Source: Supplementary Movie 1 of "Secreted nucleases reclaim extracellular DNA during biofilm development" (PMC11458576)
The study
The authors grow biofilms of undomesticated Bacillus subtilis, image the DNA found outside the cells (eDNA, a known structural polymer of the biofilm matrix) as the biofilms develop, and test what affects it.

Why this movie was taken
It is part of the basic description of eDNA in the wild type. A single wild-type NCIB 3610 colony biofilm, seeded as a small drop of cells, grows on solid MSgg minimal agar at 30°C. Grey is phase contrast and shows the colony and the well around it. Green (label "eDNA") is TOTO-1, a DNA dye in the agar that does not enter intact cells; in standard MSgg medium its fluorescence scales linearly with eDNA concentration. One panel, with both channels merged. Each frame is stitched from many 10x fields, so tile edges can be visible. Images were taken every hour; the printed clock runs from 0 to 55 hours. Scale bar 2000 µm.

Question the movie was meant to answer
Where and when is eDNA signal seen in the colony as it develops, and does its level or distribution change over time?

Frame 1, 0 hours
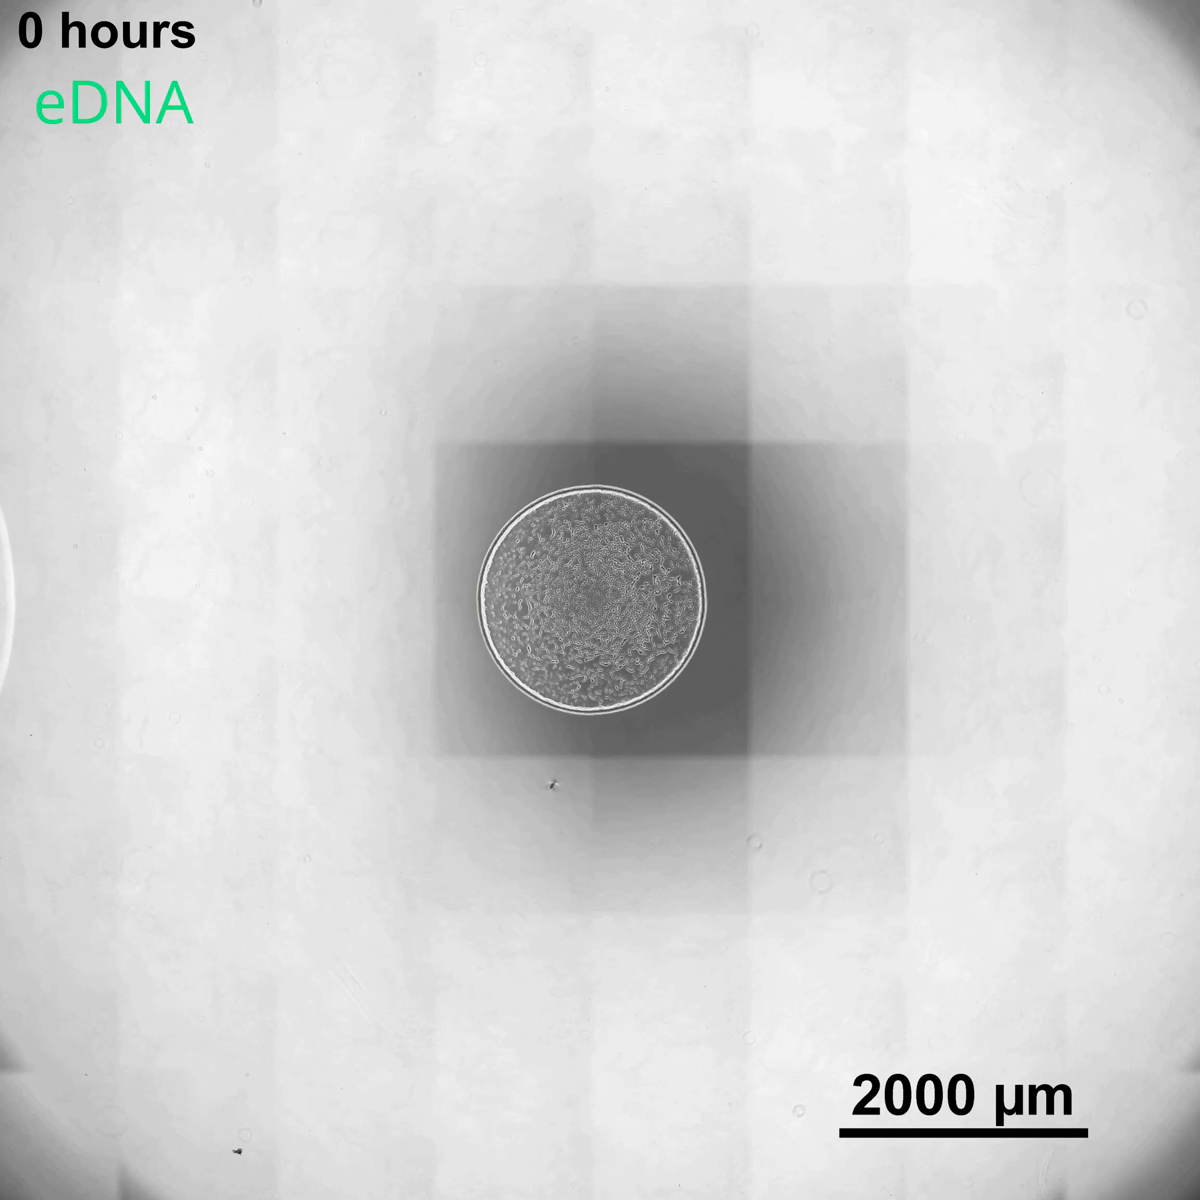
Bacillus subtilis NCIB 3610 is an undomesticated strain that builds structured biofilms. From other work, its founder cells divide and chain, then diversify into motile, matrix-producing and sporulating types. The matrix producers secrete exopolysaccharide, TasA protein fibres and a water-repellent BslA coat, and MSgg, a minimal glycerol-glutamate medium, favours this programme. DNA outside the cells is another matrix polymer. It can come from lysed cells or from release by living ones, and it can be lost to nucleases or diffusion, so its level at any time is a balance. TOTO-1 cannot cross an intact membrane, so it reports DNA that has left cells, although it would also stain dead cells with leaky membranes. The experiment asks when and where that pool appears as the colony grows, and whether it persists.

At 0 hours the colony is only a founder population. Cells lie in a disc about 1.8 mm across, scattered as small clusters with bare agar between them, and the sharp bright rim probably marks the edge of the dried drop. No wrinkles or outward growth are visible. No TOTO-1 signal is visible either, so the inoculum brought little detectable eDNA, and later signal should mostly reflect release during development. The dark surround is phase-contrast shading, not biomass.

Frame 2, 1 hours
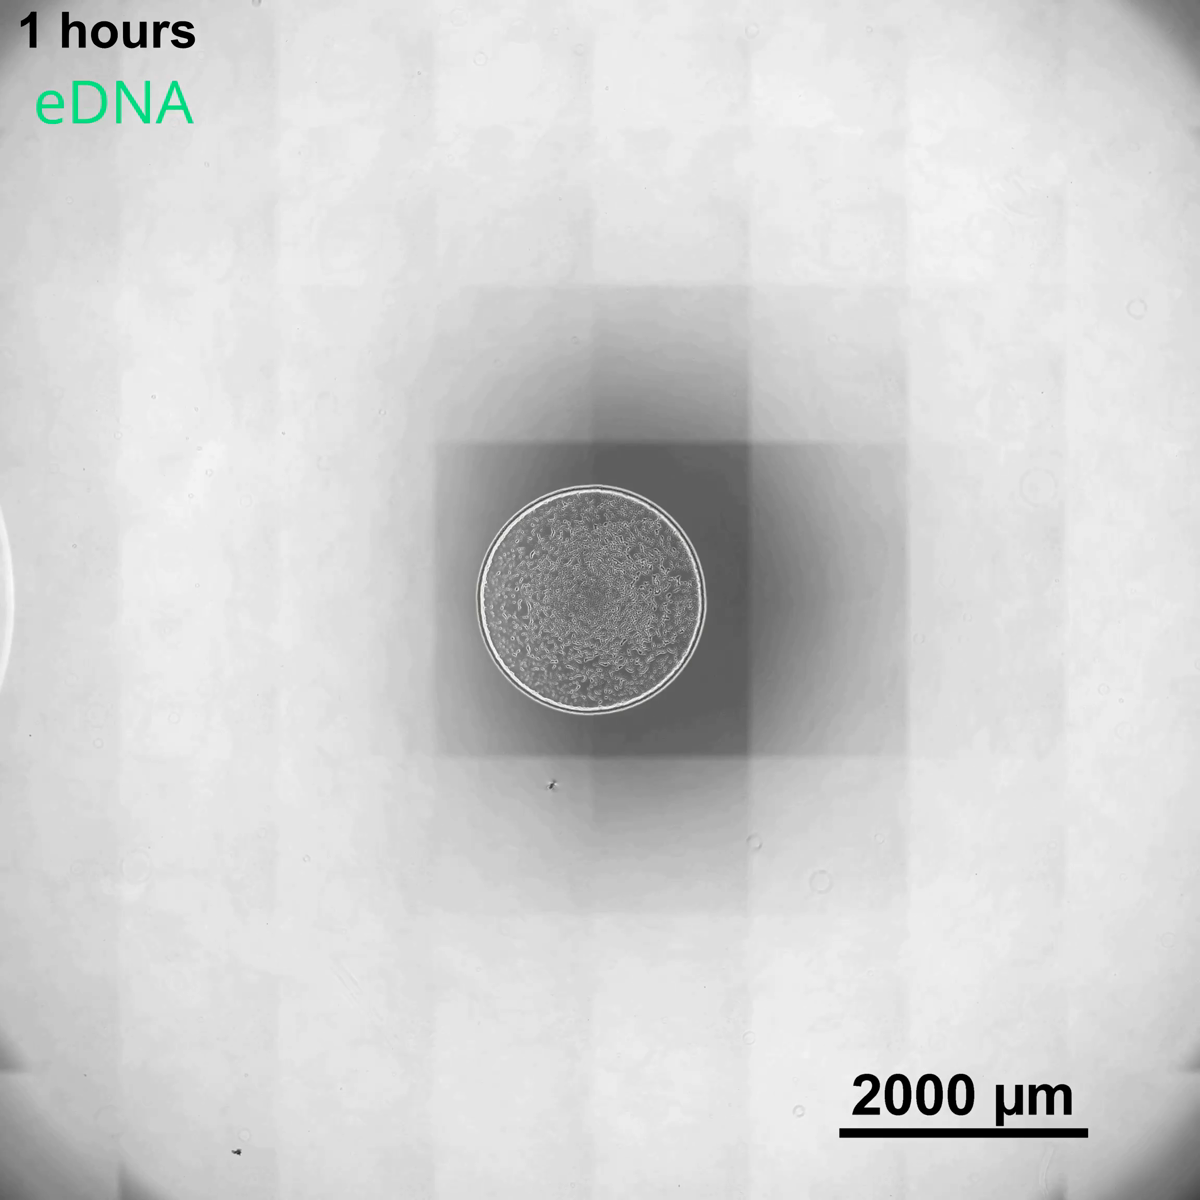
The founder cells are still settling in: the colony has not spread past the edge of the original drop, and the clusters keep nearly the same arrangement. They look marginally fuller in places, which could be early division, but the difference is too small at this magnification to claim growth. That fits cells adapting to a minimal medium; in MSgg, doubling is slow enough that an hour would probably bring at most about one division, much of it hidden inside existing clusters. The stable rim also indicates that cells are neither swarming nor sliding outward yet.

TOTO-1 still reports no visible eDNA. Spotting and drying on the agar therefore did not cause a detectable burst of lysis, at least at this display sensitivity, and the sparse founders have not built up a pool of released DNA.

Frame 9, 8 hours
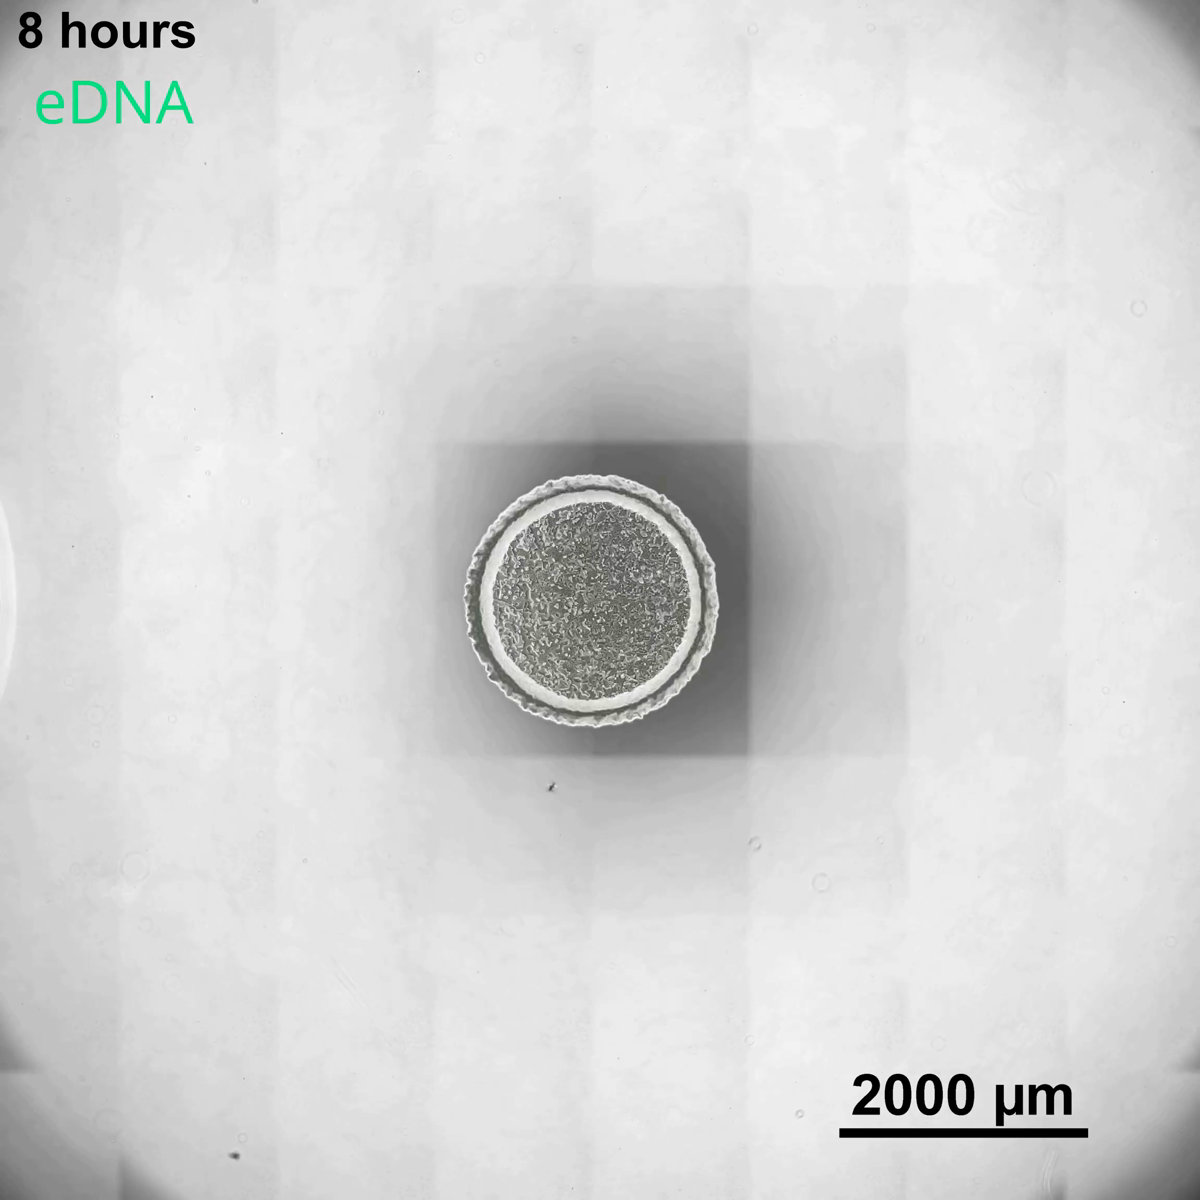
The founders have multiplied into a continuous cell layer, and the colony has begun to expand. Through about 4 hours cells mainly filled the gaps between clusters while the colony edge barely moved; by 6 hours the interior was crowded and coarsely textured, probably because cells were piling into layers. The margin then advanced faster, taking the colony from about 1.9 to 2.1 mm across, with more than half of that gain in the last two hours. Its newly scalloped edge suggests chains or bundles of cells buckling outward as growth pushes them, as chaining B. subtilis does elsewhere (PMC6533293), though matrix-driven spreading could contribute. The broad bright band inside it probably marks thicker growth near the old drop edge, exaggerated by phase halo.

A very faint, diffuse tint appears across the colony from about 6 hours, but its hue does not match TOTO-1, so compression or autofluorescence explains it better than eDNA. Any eDNA pool is therefore still below detection, despite a large rise in biomass: growth alone has not produced signal.

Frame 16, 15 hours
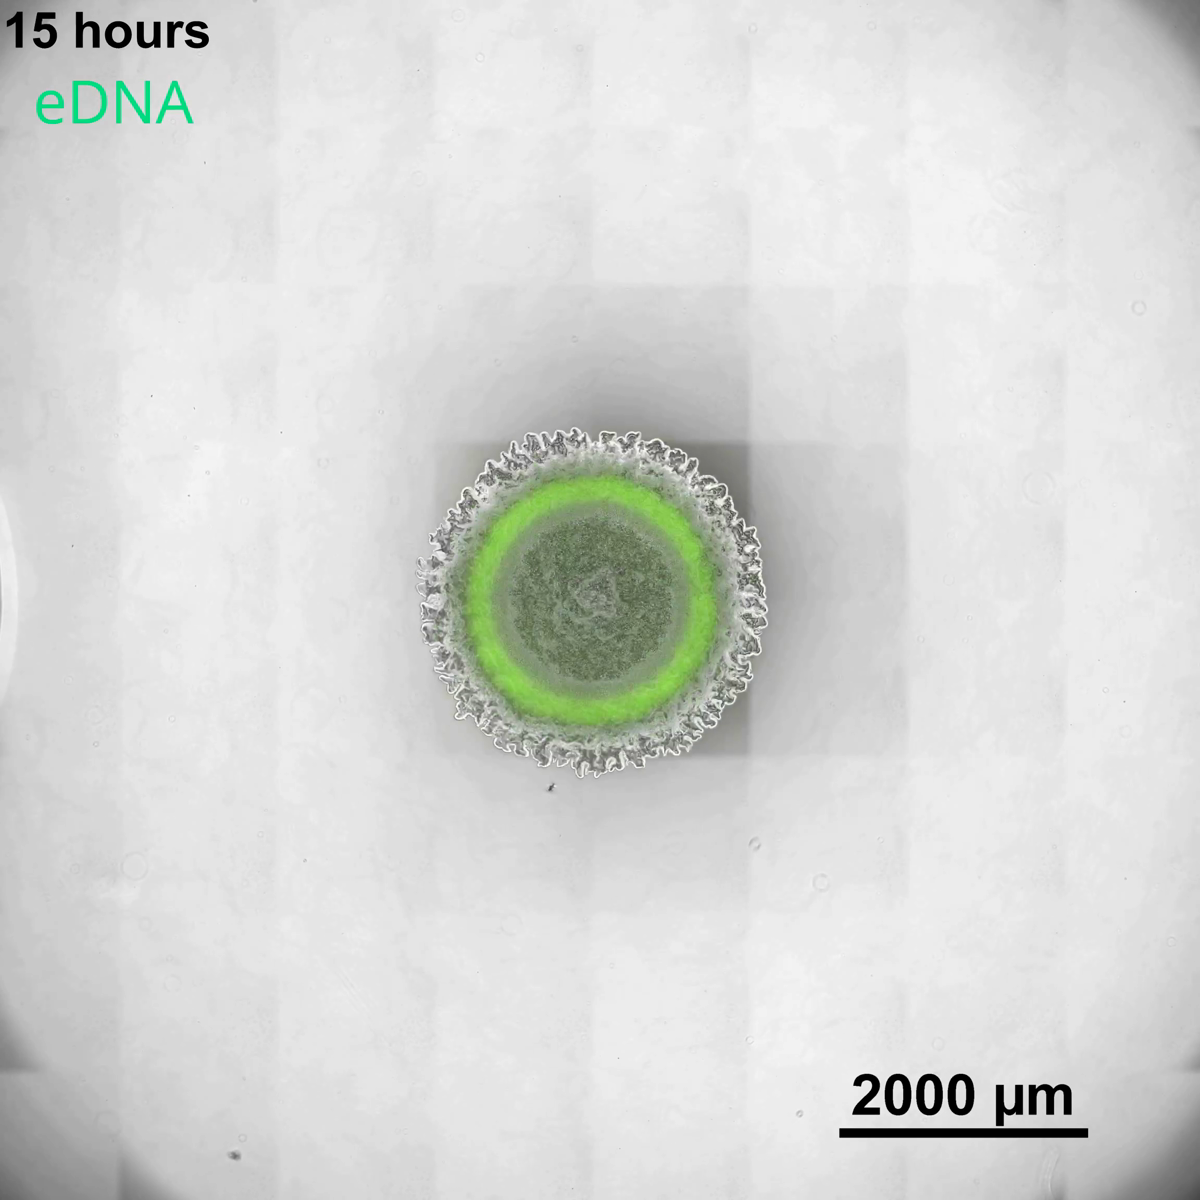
Cells near the old drop border have begun exposing DNA to TOTO-1, and they do so abruptly. At 12-13 hours the signal there is barely above the faint tint, by 14 hours it is a broken ring of flecks, and by 15 hours a bright, continuous ring about 2 mm across. The patchy start suggests many local release sites merging. Growth is steadier: the colony widens to about 2.8 mm, its edge frills further, and the centre becomes folded by 12 hours.

The pool therefore did not simply follow biomass. The ring formed in cells laid down many hours earlier, while the youngest margin remains dark and the crowded centre weak. Probably cells at the drop edge, where drying may have concentrated founders, crossed a density or nutrient threshold first. In other B. subtilis work, quorum sensing, prophage lysis, sibling killing and localized death have been linked to DNA release or lysis; this movie cannot separate them, or exclude leaky dead cells.

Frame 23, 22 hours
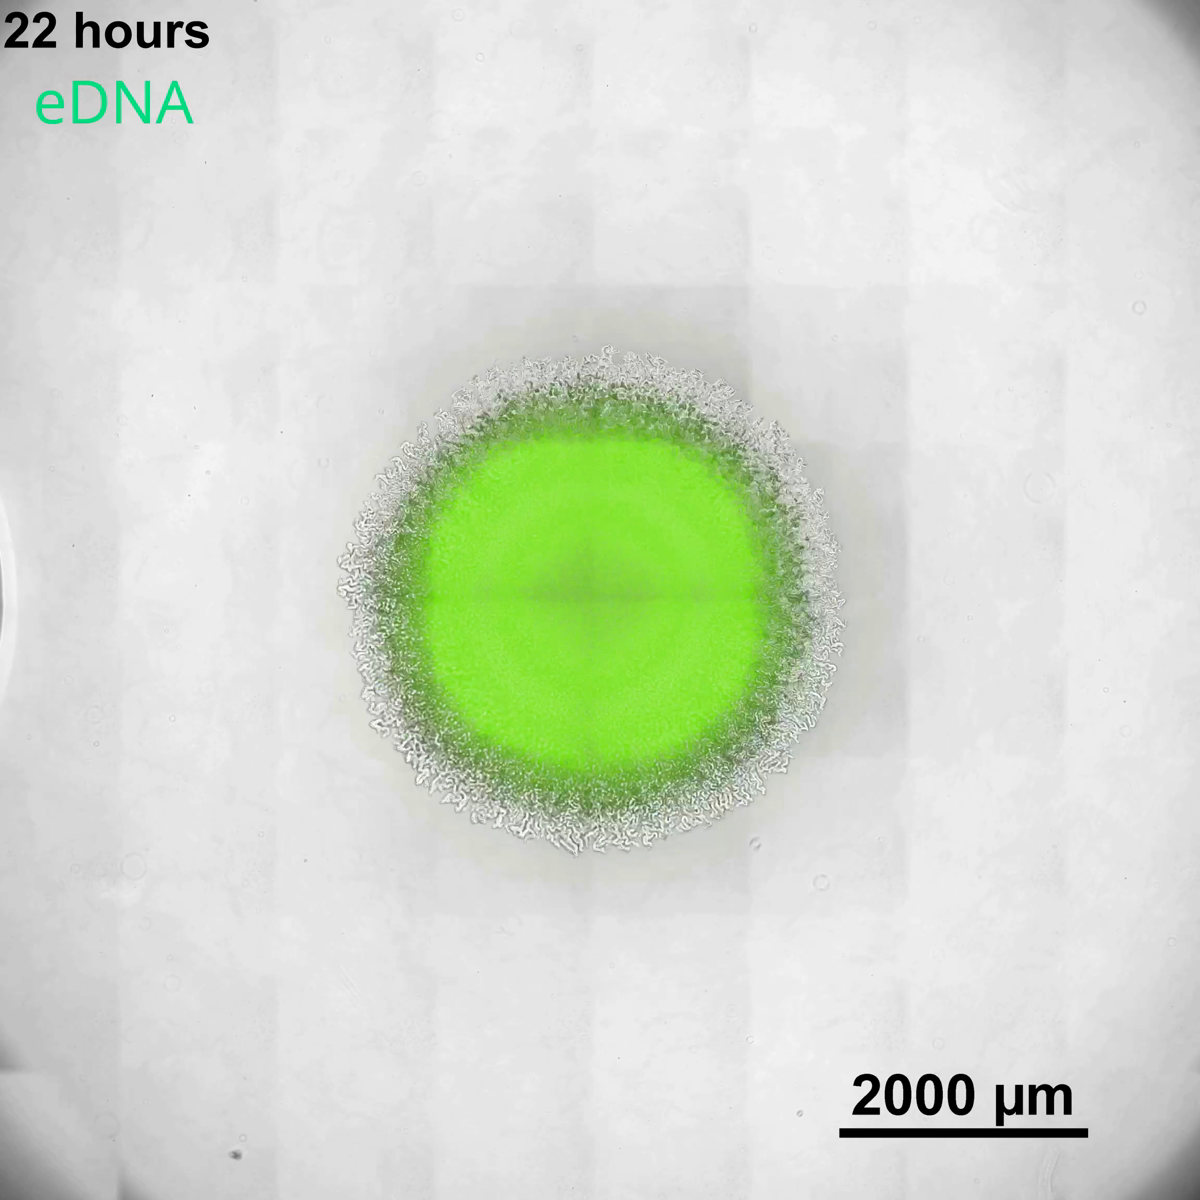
The colony has turned local DNA release into a pool that fills its older interior, lagging behind its growing front. From 15 to 18 hours the TOTO-1 ring broadens, its outer border moving from about 2.0 to 2.4 mm across. The centre follows late: its signal climbs from about 16 hours, is half risen by 18 and nears a plateau by 20-21, two to three hours behind the ring. It rises largely in place, inside a ring border that had moved inward only slowly, so cells there probably release DNA late, rather than simply receiving it by diffusion; better dye access could contribute.

Meanwhile expansion quickens, and the colony reaches about 4 mm with a finer, more looped margin, consistent with buckling chains. By 22 hours bright eDNA fills slightly more than the area the whole colony occupied at 15 hours, with a dim, patchy fringe beyond and an outermost rim without signal. Strong signal reaches a given place roughly six to eight hours after the margin passed it. Release therefore appears tied to local age or crowding, as cells pass from growth to nutrient limitation. The very bright display may hide differences inside the disc; its squared outline and central cross follow image tiles, not biology.

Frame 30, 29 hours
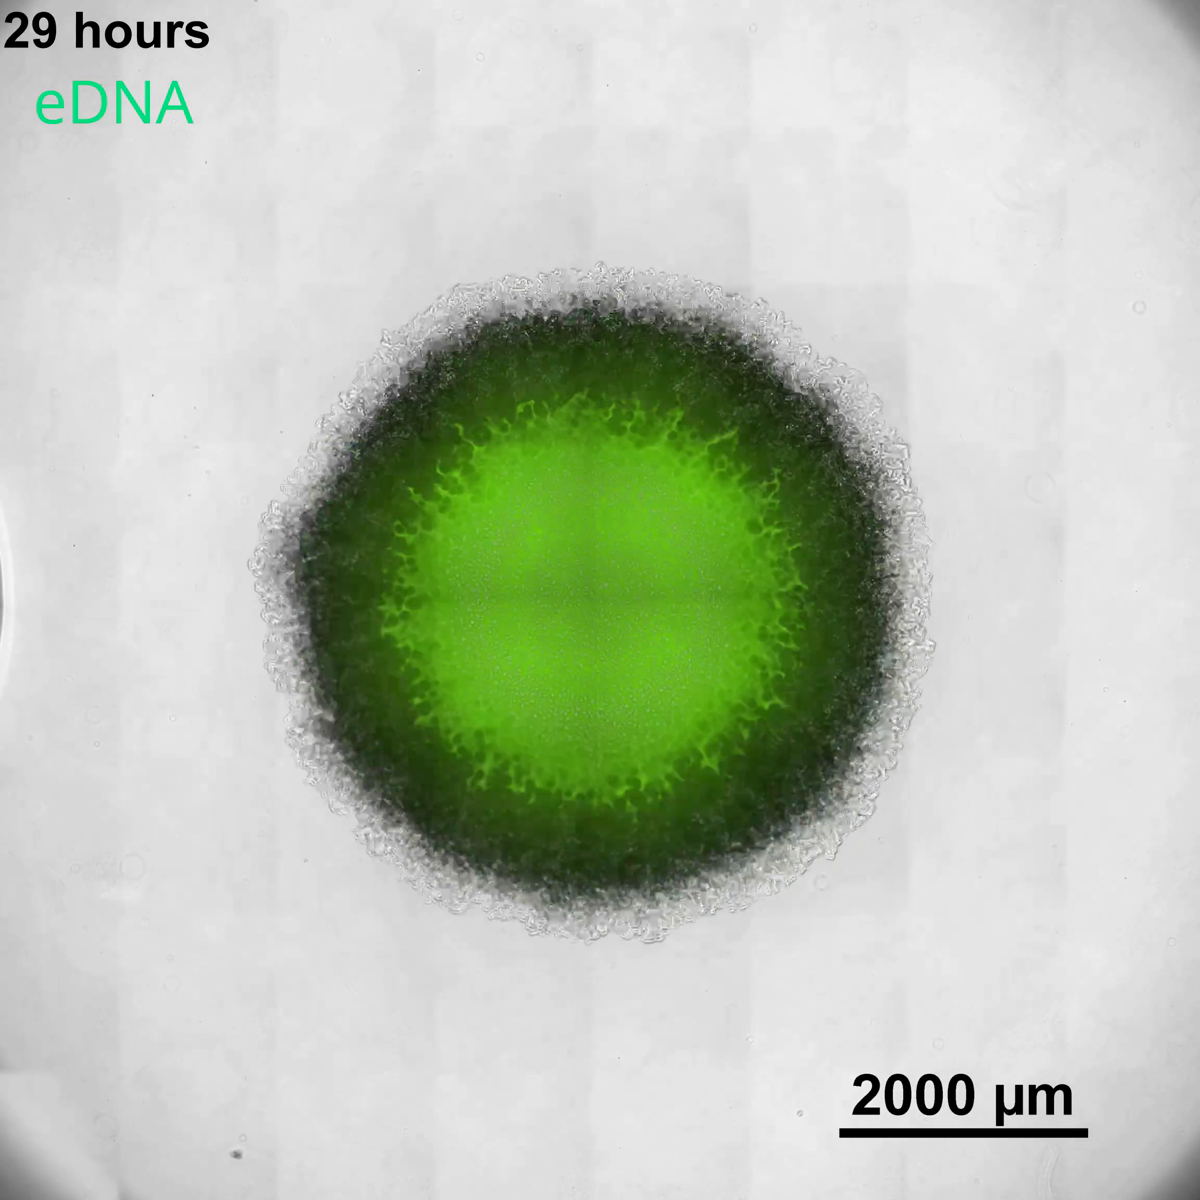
The colony's eDNA signal peaks and then falls. Until about 26 hours strong TOTO-1 signal keeps moving outward, its border widening from about 2.9 to 3.5 mm with weaker signal to about 4.0 mm, still five to seven hours behind the margin. Signal then drops together across the interior, and by 29 hours the colony total is down nearly a fifth, although the biofilm has widened steadily from about 4.0 to 5.4 mm. The outward advance fits release tied to local age; the shared fall does not, so a colony-wide change, perhaps in nutrients, probably ended net accumulation. Cells farther out peak much dimmer.

In shaken MSgg culture this strain also accumulates eDNA in a brief peak as growth stops, without detected lysis; the fast fall there was not explained by secreted DNase, and surface nucleases or DNA binding to cells were proposed (PMC3487849). Lower release plus such loss could act here. The outer colony darkens in phase from about 24 hours, probably as cells and matrix thicken behind a pale growing rim. That darkening of the merge cannot account for the fall, but thicker biomass blocking light, or bleaching, could add to it.

From 27 hours, eDNA at the core border resolves into branching strands, which sharpen by 29. They may follow folds or channels between cell bundles, or DNA-rich matrix there.

